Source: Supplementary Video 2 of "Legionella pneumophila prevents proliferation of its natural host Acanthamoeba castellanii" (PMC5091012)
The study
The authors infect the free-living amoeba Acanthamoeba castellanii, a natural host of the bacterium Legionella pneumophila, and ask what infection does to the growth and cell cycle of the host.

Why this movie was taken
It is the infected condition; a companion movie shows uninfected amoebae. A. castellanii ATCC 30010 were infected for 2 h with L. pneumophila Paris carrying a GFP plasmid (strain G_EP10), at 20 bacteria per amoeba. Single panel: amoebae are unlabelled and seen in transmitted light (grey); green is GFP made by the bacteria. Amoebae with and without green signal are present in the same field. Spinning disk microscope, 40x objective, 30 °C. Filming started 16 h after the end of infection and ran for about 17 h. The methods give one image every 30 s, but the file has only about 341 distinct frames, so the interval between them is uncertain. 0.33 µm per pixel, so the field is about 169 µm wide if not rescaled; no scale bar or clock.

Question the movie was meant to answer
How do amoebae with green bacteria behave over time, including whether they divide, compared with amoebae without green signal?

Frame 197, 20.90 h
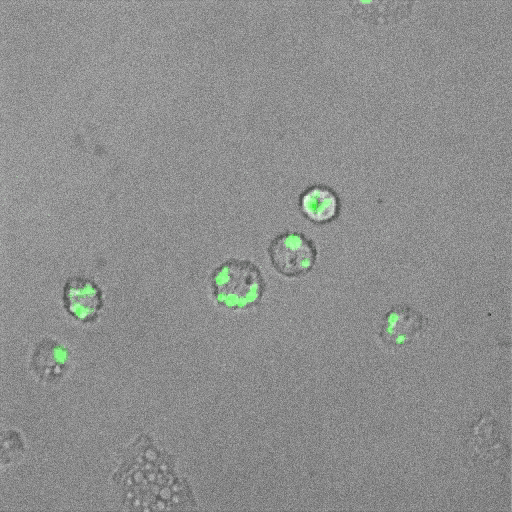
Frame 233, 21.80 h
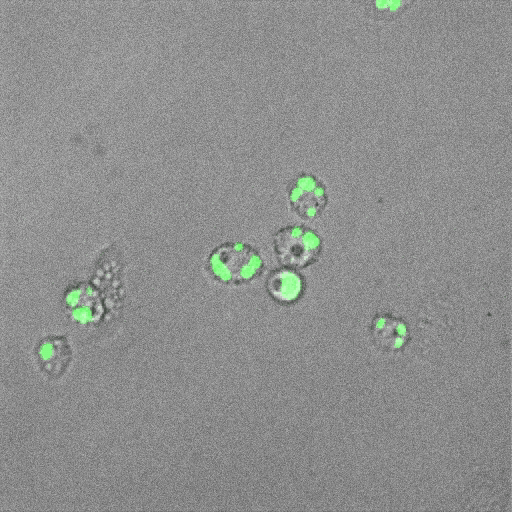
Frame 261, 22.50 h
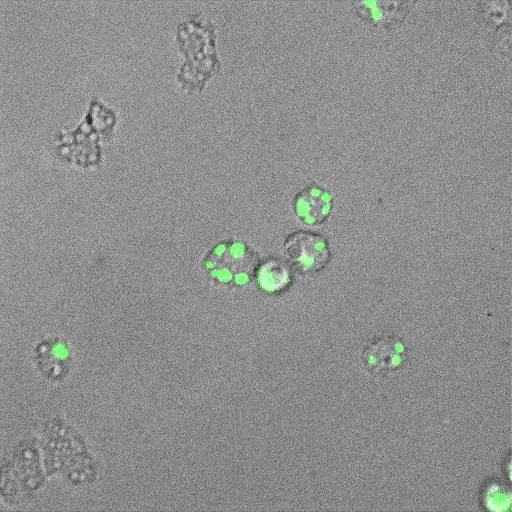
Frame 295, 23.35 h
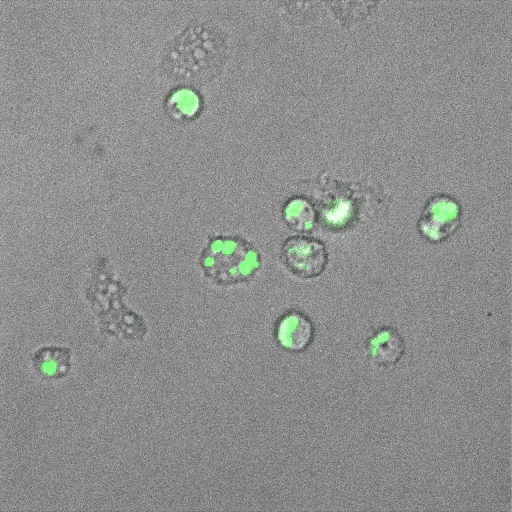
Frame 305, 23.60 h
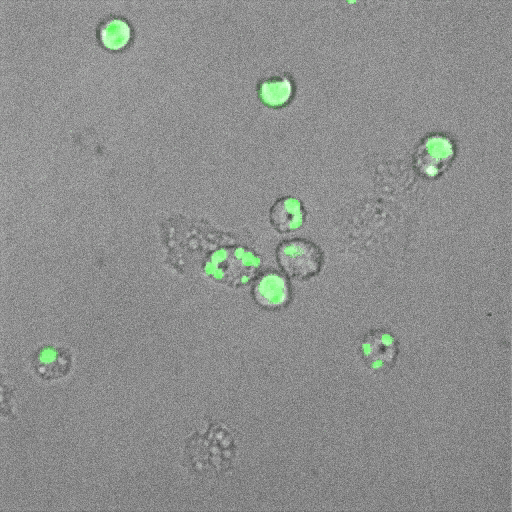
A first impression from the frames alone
Trophozoite contact often comes minutes before an infected host rounds, but many contacts do nothing. Seen: contacts precede rounding at about 19.65, 21.85, 27.25, 27.50, 27.75 and 30.25 h, while repeated contacts at 23.60-25.25 h release no host. The lower-right host starts rounding alone at about 26.5 h, and the top-edge host rounds and spreads again at 32.40-32.75 h. Inference: a push may peel weakly held cells, or contact may trigger cortical contraction with graded thresholds. Both differ from random coincidence, which is not excluded because trophozoites pass often.

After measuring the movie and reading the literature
Infected amoebae often detach when a neighbour touches
In one movie, seven of the eight times a settled, Legionella-filled amoeba was seen to come off the surface, a crawling amoeba with no visible bacteria was touching it or had touched it one image earlier, although about 40 of 47 such touches released nothing.

Some needed tests could not be run: contacts were not scored blind, no second infected movie exists, touches in the uninfected movie were not scored singly, and nothing here perturbs adhesion or contraction. The claim is therefore a timing association in one field.

Amoebae full of Legionella sit rounded and nearly still while trophozoites without visible bacteria crawl past. I followed eleven settled infected hosts and scored each touch by eye. Eight came off. In seven of eight a trophozoite was touching, or had touched one kept frame earlier (about 3 min). The eighth rounded over more than an hour and left alone, as the first reader noted. Touches fill 101 of 1602 host-frames, so chance predicts about 0.5 coincidences rather than seven. This was the reader's own refutation test, and it did not refute. The p values are overstated, because four of the eight releases fall within about 0.6 h, including the untouched one, and may share a cause. An automatic score agreed, but it also flagged the untouched host, so I do not count it as independent.

Most touches release nothing: about 40 of 47, and three hosts were touched 16 times in all without leaving. Hosts still move more around touches (median 9.7 against 4.0 pixels), though the comparison windows differed in length, which inflates the gap. Movement was away from the neighbour in 27 of 37 touches, yet of five measured releases two moved toward it. Rounding exceeded the host's own quiet range in only 12 of 39 touches. The top-edge host rounded when touched, stayed round after the neighbour left, and spread again; a cluster host did likewise. The large central host, once freed, settled again.

The simplest reading is that infected cells hold weakly and a neighbour peels, pushes or carries them off. Figure 3B supports the premise: floating cells rise strongly with live bacteria and not with the dotA mutant. Mechanism remains untested. Active contraction would also explain rounding that outlasts the touch; a shared late detachment wave would explain the cluster.

The source paper reports rounding, weak adhesion and detachment, and no passage found links them to touch. Among other papers opened, the nearest describes virus-infected amoebae clumping with uninfected ones, the opposite outcome. What is left as new is the touch timing and the reversibility. I rate it modest: known weak adhesion, with a likely everyday trigger.

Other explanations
1. Active contraction of the host evoked by touch, about 18% as main cause. For: T and H round beyond the touch and re-spread; B brightens before moving. Against: 27 of 39 touches give no rounding above the host's own range; recoil after peeling would look alike. Untested.
2. Shared cause, such as flow or a late-infection wave of detachment, with touches incidental, about 10%. For: D, H, I and E leave within 0.6 h, and E untouched. Against: neighbours such as C and F stay; A, B, C and U leave at other times with touches.
3. Trophozoites attracted to loosening hosts, about 7%. For: 3-min sampling cannot order events finely. Against: by eye most released hosts look unchanged before touch, and E had no neighbour at release.
4. Coincidence, about 5%. Against: 0.46 expected, 7 seen, with independence overstated and scoring unblinded.
5. Autonomous rounding and detachment fits E (1 of 8), and perhaps floaters whose release was not seen. Stage drift is excluded.

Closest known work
Nearest, opened: PMC5091012, the source. Same: infected cells round, adhere weakly and float. Left as new: the timing of 7 of 8 visible releases with a neighbour's touch, plus reversible rounding and resettling, in one movie.
PMC6336878 (opened passages): tupanvirus-infected amoebae aggregate with uninfected ones; same kind of encounter, opposite outcome.
PMC8552732 (opened passages): late rounding of giant-virus-infected A. castellanii; no touch trigger in the passages read.
PMC4568765 (opened passages): Icm/Dot-dependent inhibition of phagocyte migration; no neighbour effect in the passages read.
PMC11592243 (abstract only): Dictyostelium detachment under flow; external force, no infection.
No other match in checks.

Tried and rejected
Fixed texture thresholds flagged nearly every frame because the host rim bled into the ring. A centred rolling baseline erased track ends and gave 0 of 6 releases; the past-only version gives 5-6 of 6 but also flags untouched E, so it is not relied on. Interior brightness was a poor rounding measure. A wrong null window in a check gave NaN; its replacement in a check is not length-matched. Stage drift was rejected. Edge host G and brief floaters were left out. A general push model was narrowed, since 2 of 5 measured releases moved toward the neighbour.

